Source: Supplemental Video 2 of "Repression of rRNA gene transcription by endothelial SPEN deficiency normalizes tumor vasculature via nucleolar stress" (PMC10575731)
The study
The authors reduce or delete SPEN, a large RNA-binding nuclear protein, in cultured human umbilical vein endothelial cells (HUVECs) and in mouse endothelium, and ask what it does in endothelial cell behaviour, in blood vessel growth and in tumor vessels.

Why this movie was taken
It is part of the basic description of cultured cells after knockdown. HUVECs were transduced with a lentivirus carrying an shRNA against SPEN (SPENi) and expressing EGFP. Green is EGFP, which marks transduced cells; it is not described as labelling any particular structure. Supplemental Video 1 is the companion control (nonsense shRNA, NC). Single panel, live-cell fluorescence microscopy, one image every 5 min; the printed clock runs from 0 to about 6.17 h. Many frames in the file are repeats. No scale bar is visible in the frames supplied. The assignment to SPENi rests on the video number and the supplement text; no treatment label is visible in those frames.

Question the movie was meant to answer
How does an endothelial cell with SPEN knocked down behave over several hours, in size, shape, movement and division, for comparison with a control cell?

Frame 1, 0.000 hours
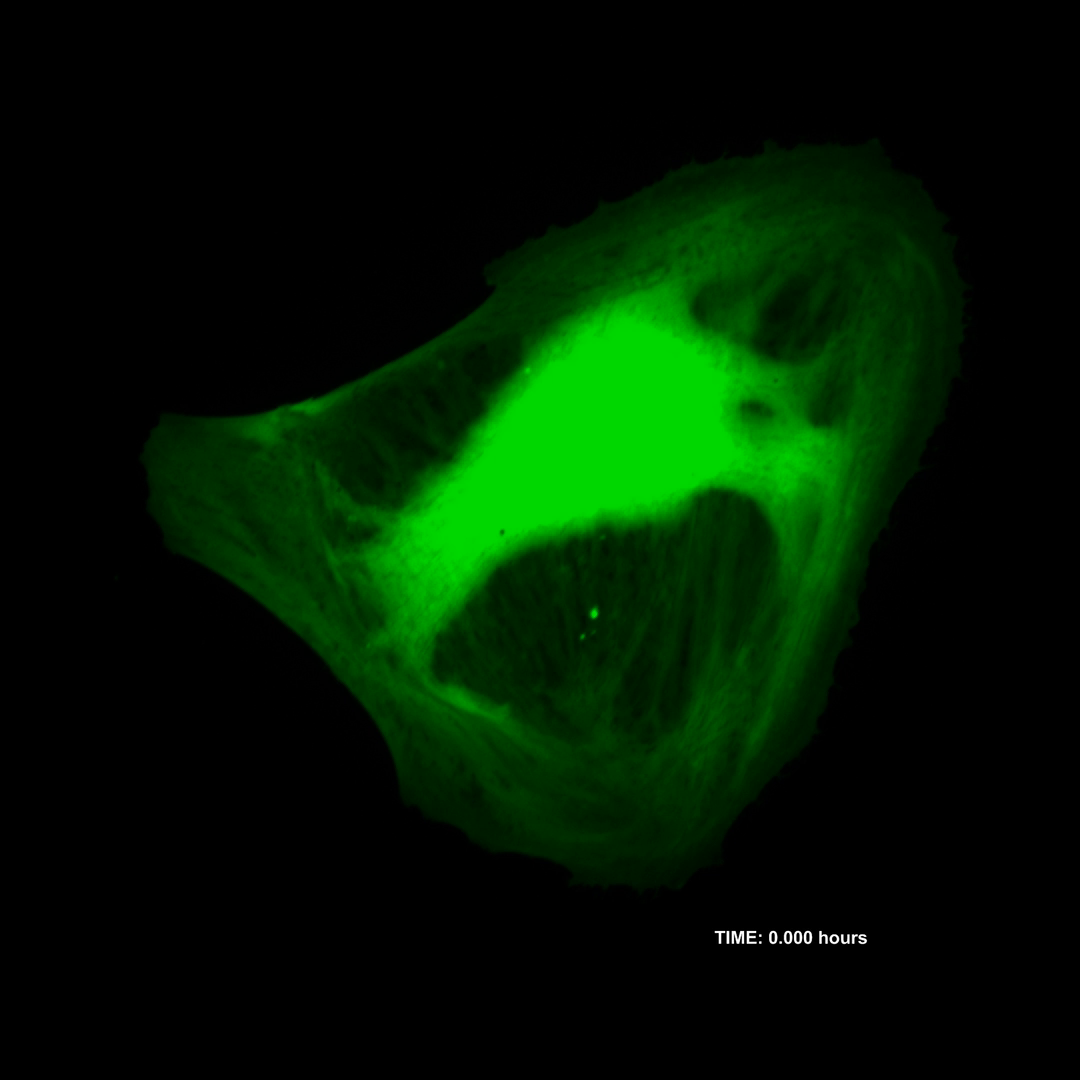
This is a single cultured human endothelial cell, lying flat with no labelled neighbour touching it. Such a cell normally grips the substrate through integrin adhesions. Actin polymerisation pushes its thin margin outward while actomyosin bundles pull inward, and the balance sets its shape and movement. SPEN acts upstream, in the nucleus, where from other work it binds RNA and recruits co-repressors, including at Notch target genes. Any effect of its knockdown on shape, movement or division would therefore come through altered gene expression, and the control movie is needed to recognise it.

EGFP confirms that this cell was transduced, but not how much SPEN remains. Assuming the EGFP is soluble, its brightness mostly reports cell thickness: the cytoplasm is piled into a deep central body, saturated enough to hide the nucleus, and thins to dim sheets around it. Fine parallel striations in these sheets are probably stress fibres, seen indirectly. The smooth, inward-curving edges suggest tension between anchored corners, while the broad, finely toothed margins are probably adherent lamella.

The cell is thus in interphase-like, well-spread form, not rounded for mitosis. No single front dominates, so its direction of travel is unclear. Without a scale bar or the control, I cannot call it enlarged.

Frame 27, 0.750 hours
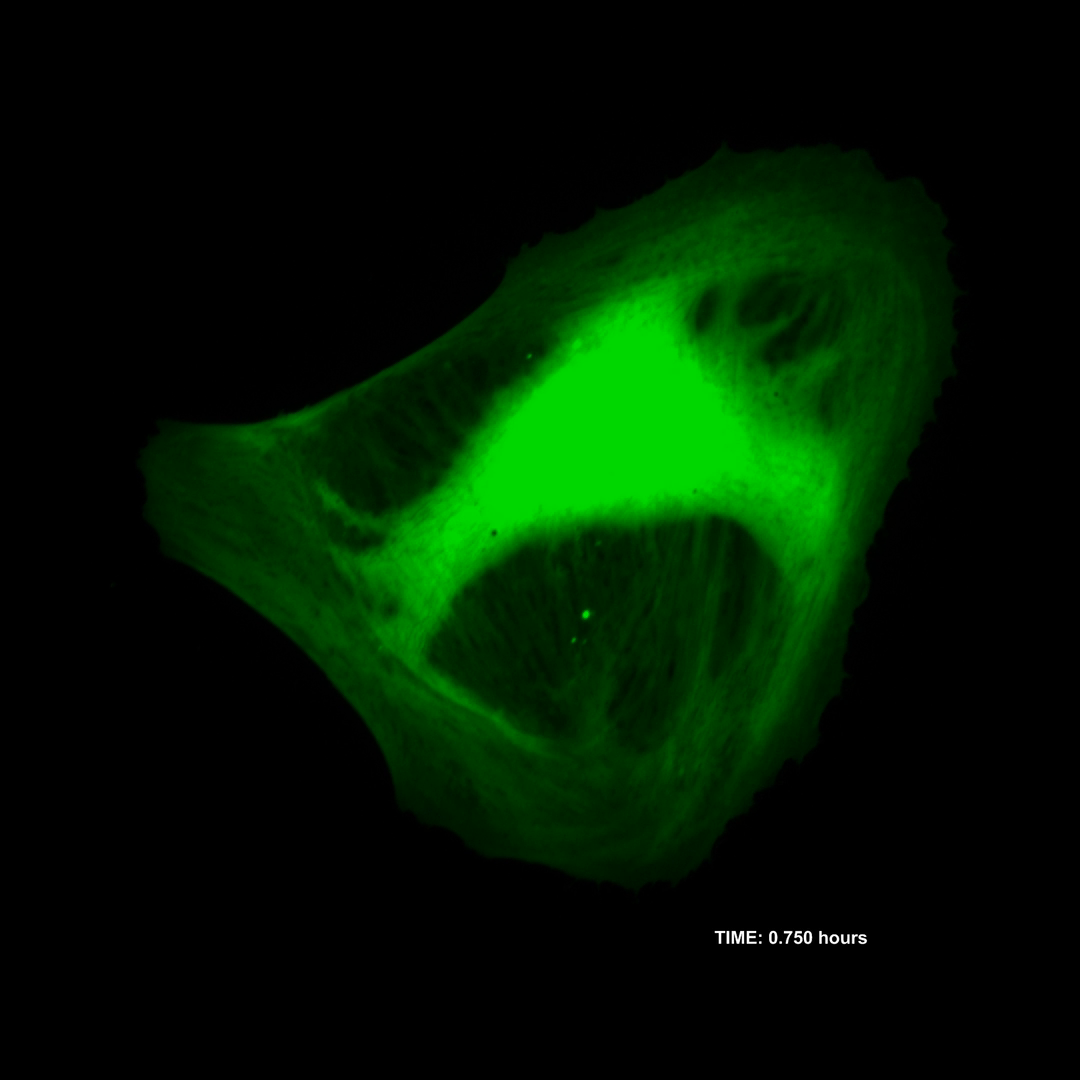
The cell is remodelling internally while its anchored outline stays almost fixed. The deep cytoplasm has become more compact and triangular. It thins along the arm leading to the narrow corner and thickens on the opposite side, where a thin gap beside the body fills in within about 15 minutes and the body then encroaches on the neighbouring thin sheet. Loss on one side with gain on the other suggests redistribution of cytoplasm, probably driven by uneven actomyosin tension; bleaching alone would not produce the gain. The nucleus may have shifted too, but saturation hides it.

At the broad margins, the fine teeth rearrange and the edge slips back slightly on the wide side, while a small step next to the long concave edge smooths out. This fits local protrusion and retraction, with adhesions turning over and tension straightening the free edge, rather than migration. The cell neither travels nor rounds up for division. Whether this stationary behaviour reflects SPEN loss needs the control.

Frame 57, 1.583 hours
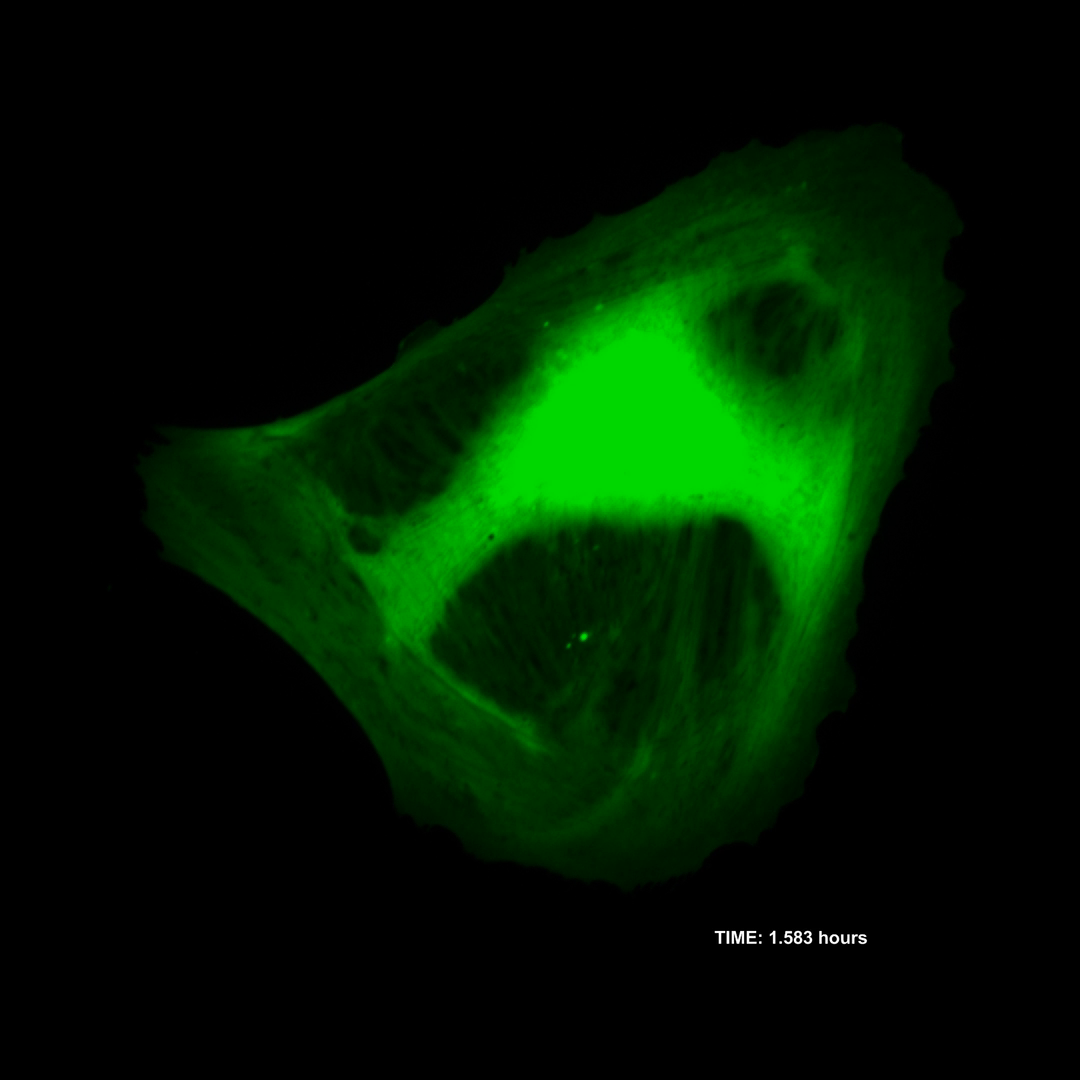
The cell is now extending its broad end while one corner of the narrow end begins to let go. The broad end's far corner advances and sharpens, and the margin below it also gains ground in places. This probably reflects actin-driven protrusion outpacing retraction. At the narrow tip, small notches open from about 1 hour at the corner next to the long concave edge and lengthen into spikes, probably membrane still held at adhesions as the margin between them retracts; the opposite corner stays put. A faint flap appears on the long concave edge by about 1.4 hours, so even this taut edge can still protrude. This is weak polarisation at most, not yet migration.

Inside, the brightest cytoplasm withdraws further from the narrow arm while its opposite shoulder brightens, supporting continued redistribution, though some flattening or bleaching could also shrink the saturated core. Thick strands between the thin pockets at the broad end disappear, leaving one rounded pocket; the pockets near the narrow arm also shrink or fill. Puncta, possibly vesicles or EGFP aggregates, creep slowly over tens of minutes, more like drift with the cytoplasm than sustained motor transport. There is no mitotic rounding.

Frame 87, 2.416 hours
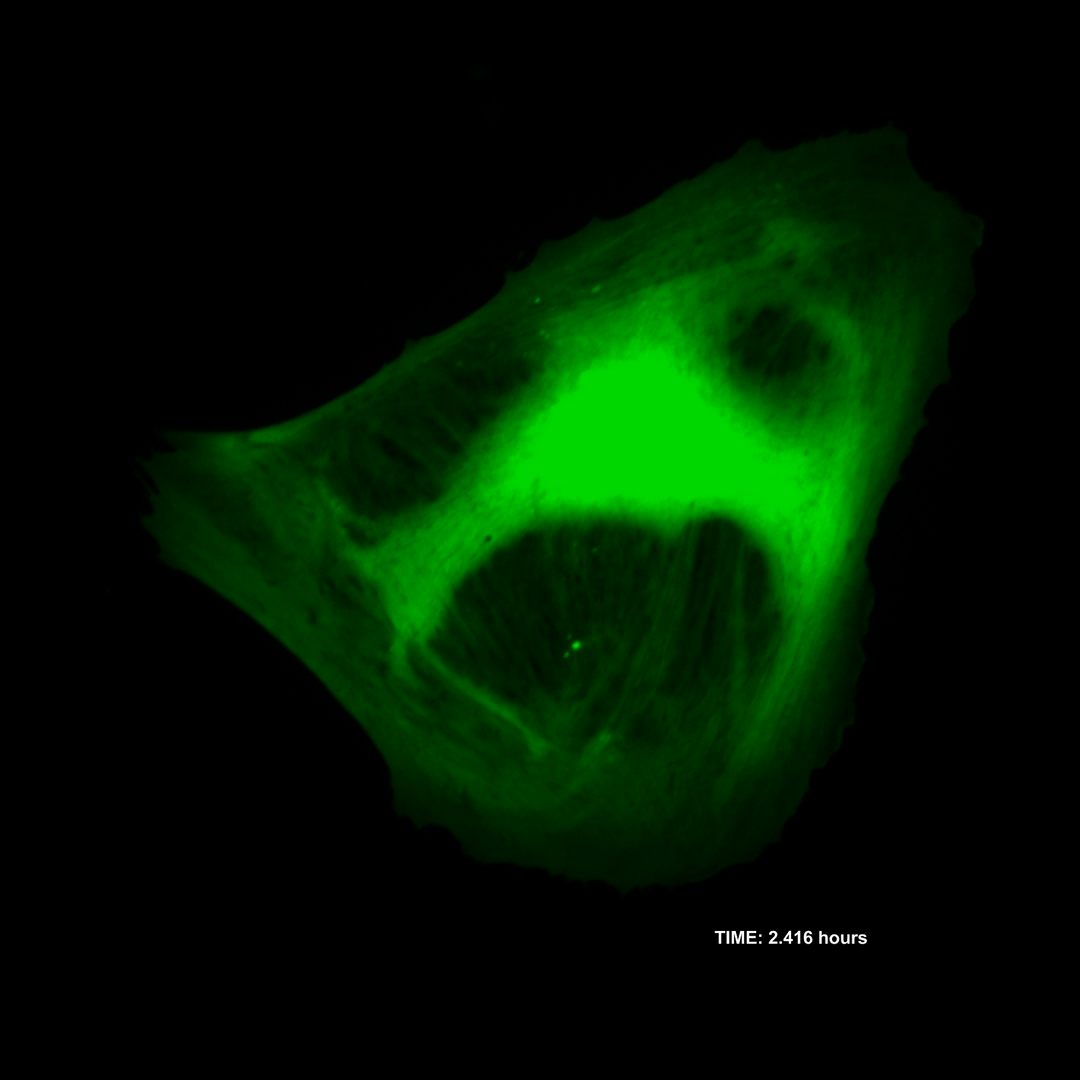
The cell is becoming a little more polarised: its broad end keeps advancing, mostly after about 2.1 hours, while the narrow end loosens further. The far outer corner extends as a dim, thin sheet, and the margin below it fills in and straightens, consistent with actin-driven lamellar protrusion followed by tension along the edge. At the narrow end, the notches that began at one corner lengthen and spread across the upper half of the tip as fine clefts between spikes, probably membrane held at remaining adhesions as others release. The flap on the concave edge has shrunk to a small tooth, so that protrusion did not persist. The cell has still not travelled.

The brightest cytoplasm continues to withdraw from the upper shoulder and spreads down the outer flank. The rounded pocket at the broad end shrinks, and the small one near the narrow arm collapses into an irregular slit. A small wedge of cytoplasm pushes into the large thin sheet along its striations, suggesting that fibres there may guide the flow. Mitotic rounding remains absent.

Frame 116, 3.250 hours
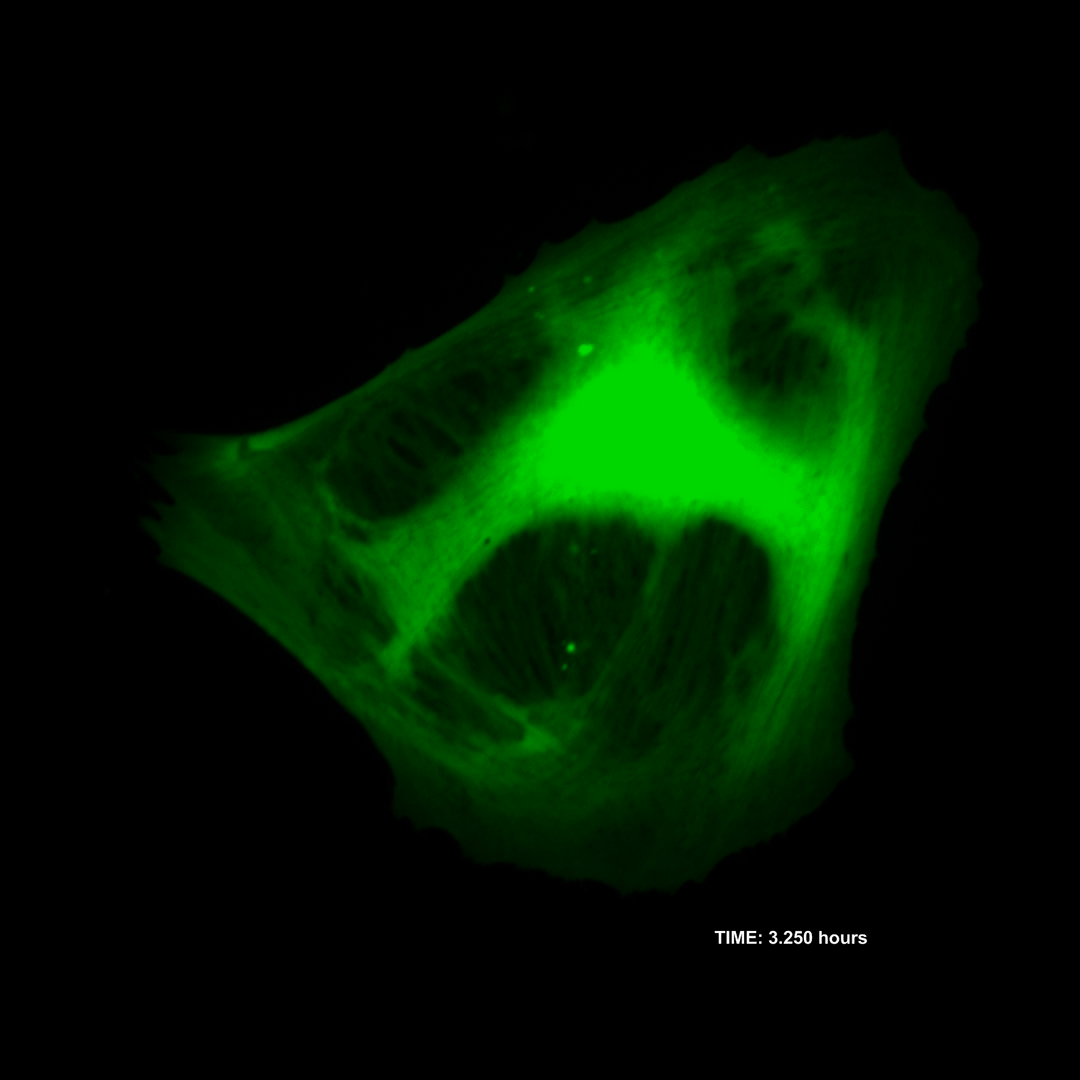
The cell has stopped gaining ground at its far outer corner, while protrusion shifts along the broad end. That corner blunts and its upper edge draws back slightly, whereas the lower outer flank pushes out a new pointed corner, most clearly late in the interval. Adhesion and protrusion sites therefore seem to be turning over rather than sustaining one front, which weakens the polarisation I suggested earlier. The narrow tip's clefts deepen slightly, but it stays attached, so the cell still does not travel.

Inside, the earlier wedge becomes a band running along the striations, partly dividing the large thin sheet and supporting fibre-guided redistribution of cytoplasm. Near the narrow arm, strands now frame another thin pocket, while the broad end's shrinking pocket reopens at its upper border, so thinning is reversible.

A bright body emerges from the deep cytoplasm by about 2.7 hours and creeps steadily outward as the core recedes. It is probably a vesicle or EGFP aggregate, partly unmasked and partly carried. There is no mitotic rounding.

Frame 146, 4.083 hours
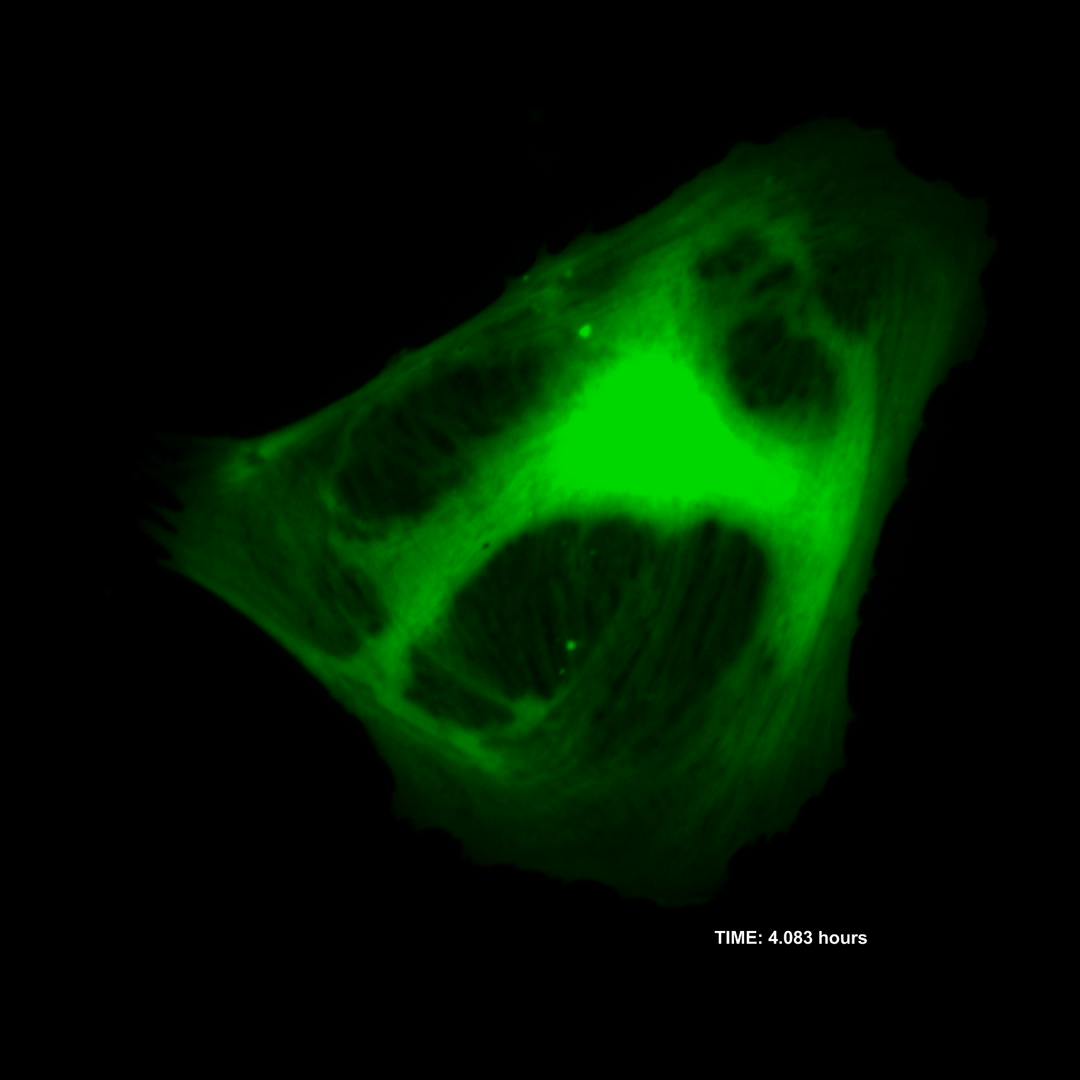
The cell resumes extending its broad end while its narrow tip stays tethered but retracts faster. The far outer corner, stalled earlier, spreads again as a dim, thin sheet, mostly after about 3.6 hours. The lowest margin pushes out late, but the pointed corner on the outer flank recedes. At the narrow tip, the clefts widen and deepen as the margin draws back between spikes whose ends hold their position. Actin-driven protrusion is therefore probably switching between sites as adhesions turn over, restoring weak polarity without migration.

Inside, the band across the large thin sheet gradually fades into fine striations, so it was a temporary ridge. Puncta beside it barely move, which weakens my earlier idea of bulk flow guided by fibres. Cytoplasm instead thickens along the long concave edge near the narrow arm, sharpening the pockets it frames, and thin pockets at the broad end become more distinct. The saturated core shrinks on both its outer flank and its narrow-arm side, probably from spreading, with bleaching possible. The bright body keeps creeping outward. There is still no mitotic rounding.

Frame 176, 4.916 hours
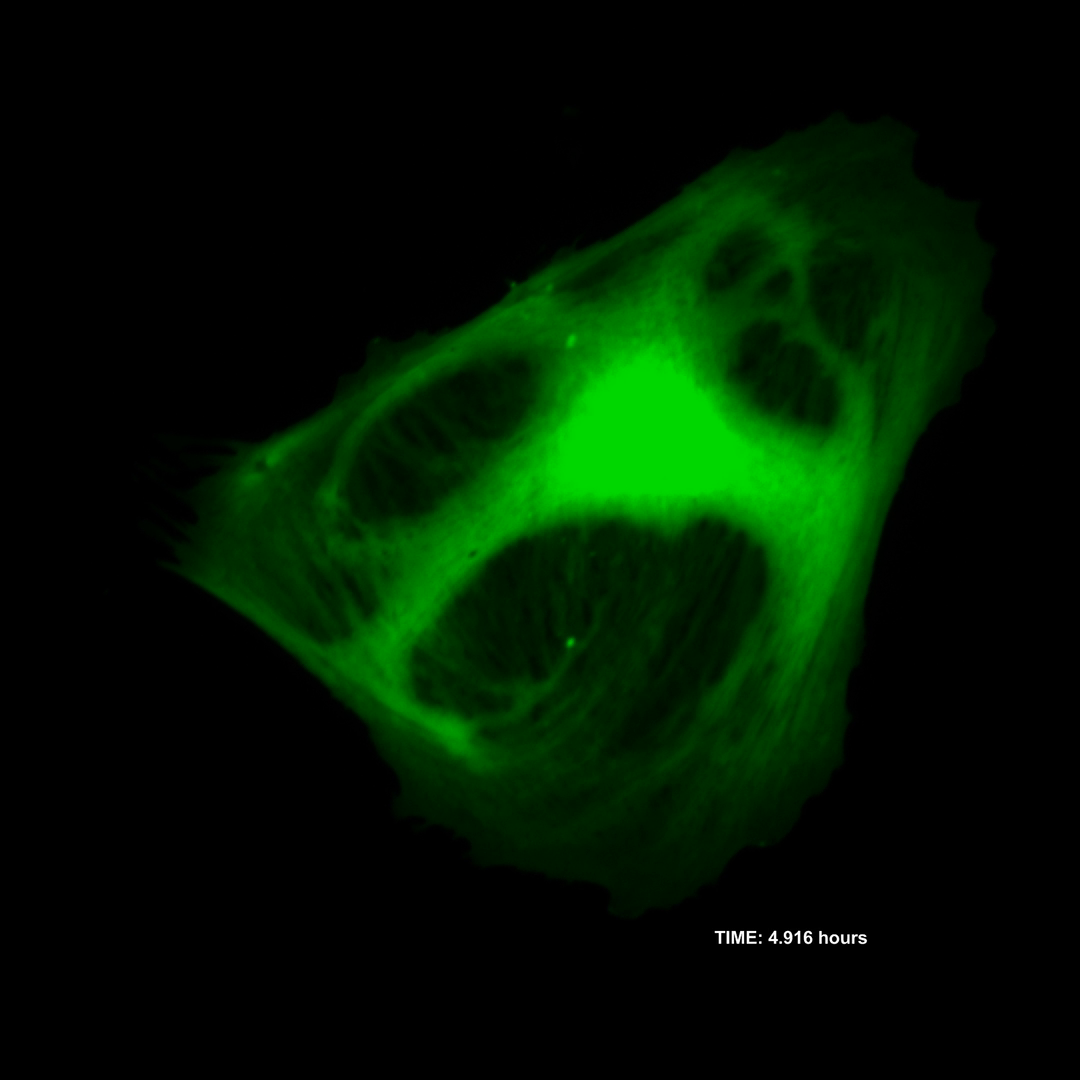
The cell still spreads by shifting its protrusions between sites, while its narrow end loosens further. The far outer corner splits into two lobes with an inward scallop between them, and the lowest protrusion moves toward the narrow side as its neighbouring margin recedes. From about 4.2 hours, a dim flap also advances and persists on the edge between the narrow tip and the far corner. The narrow tip draws back between thin spikes, probably retraction fibres at remaining adhesions. This suggests local adhesion turnover without one stable front, so the cell reshapes but still does not migrate.

Inside, the strand separating a small pocket from the large thin sheet fades after about 4.3 hours and the two merge, while a curved band more sharply frames the pocket near the narrow arm. Cytoplasm is thus probably still being redistributed. The saturated core shrinks on its outer flank, although bleaching could contribute. The bright body now drifts toward the narrow end rather than outward, and the cell shows no mitotic rounding.

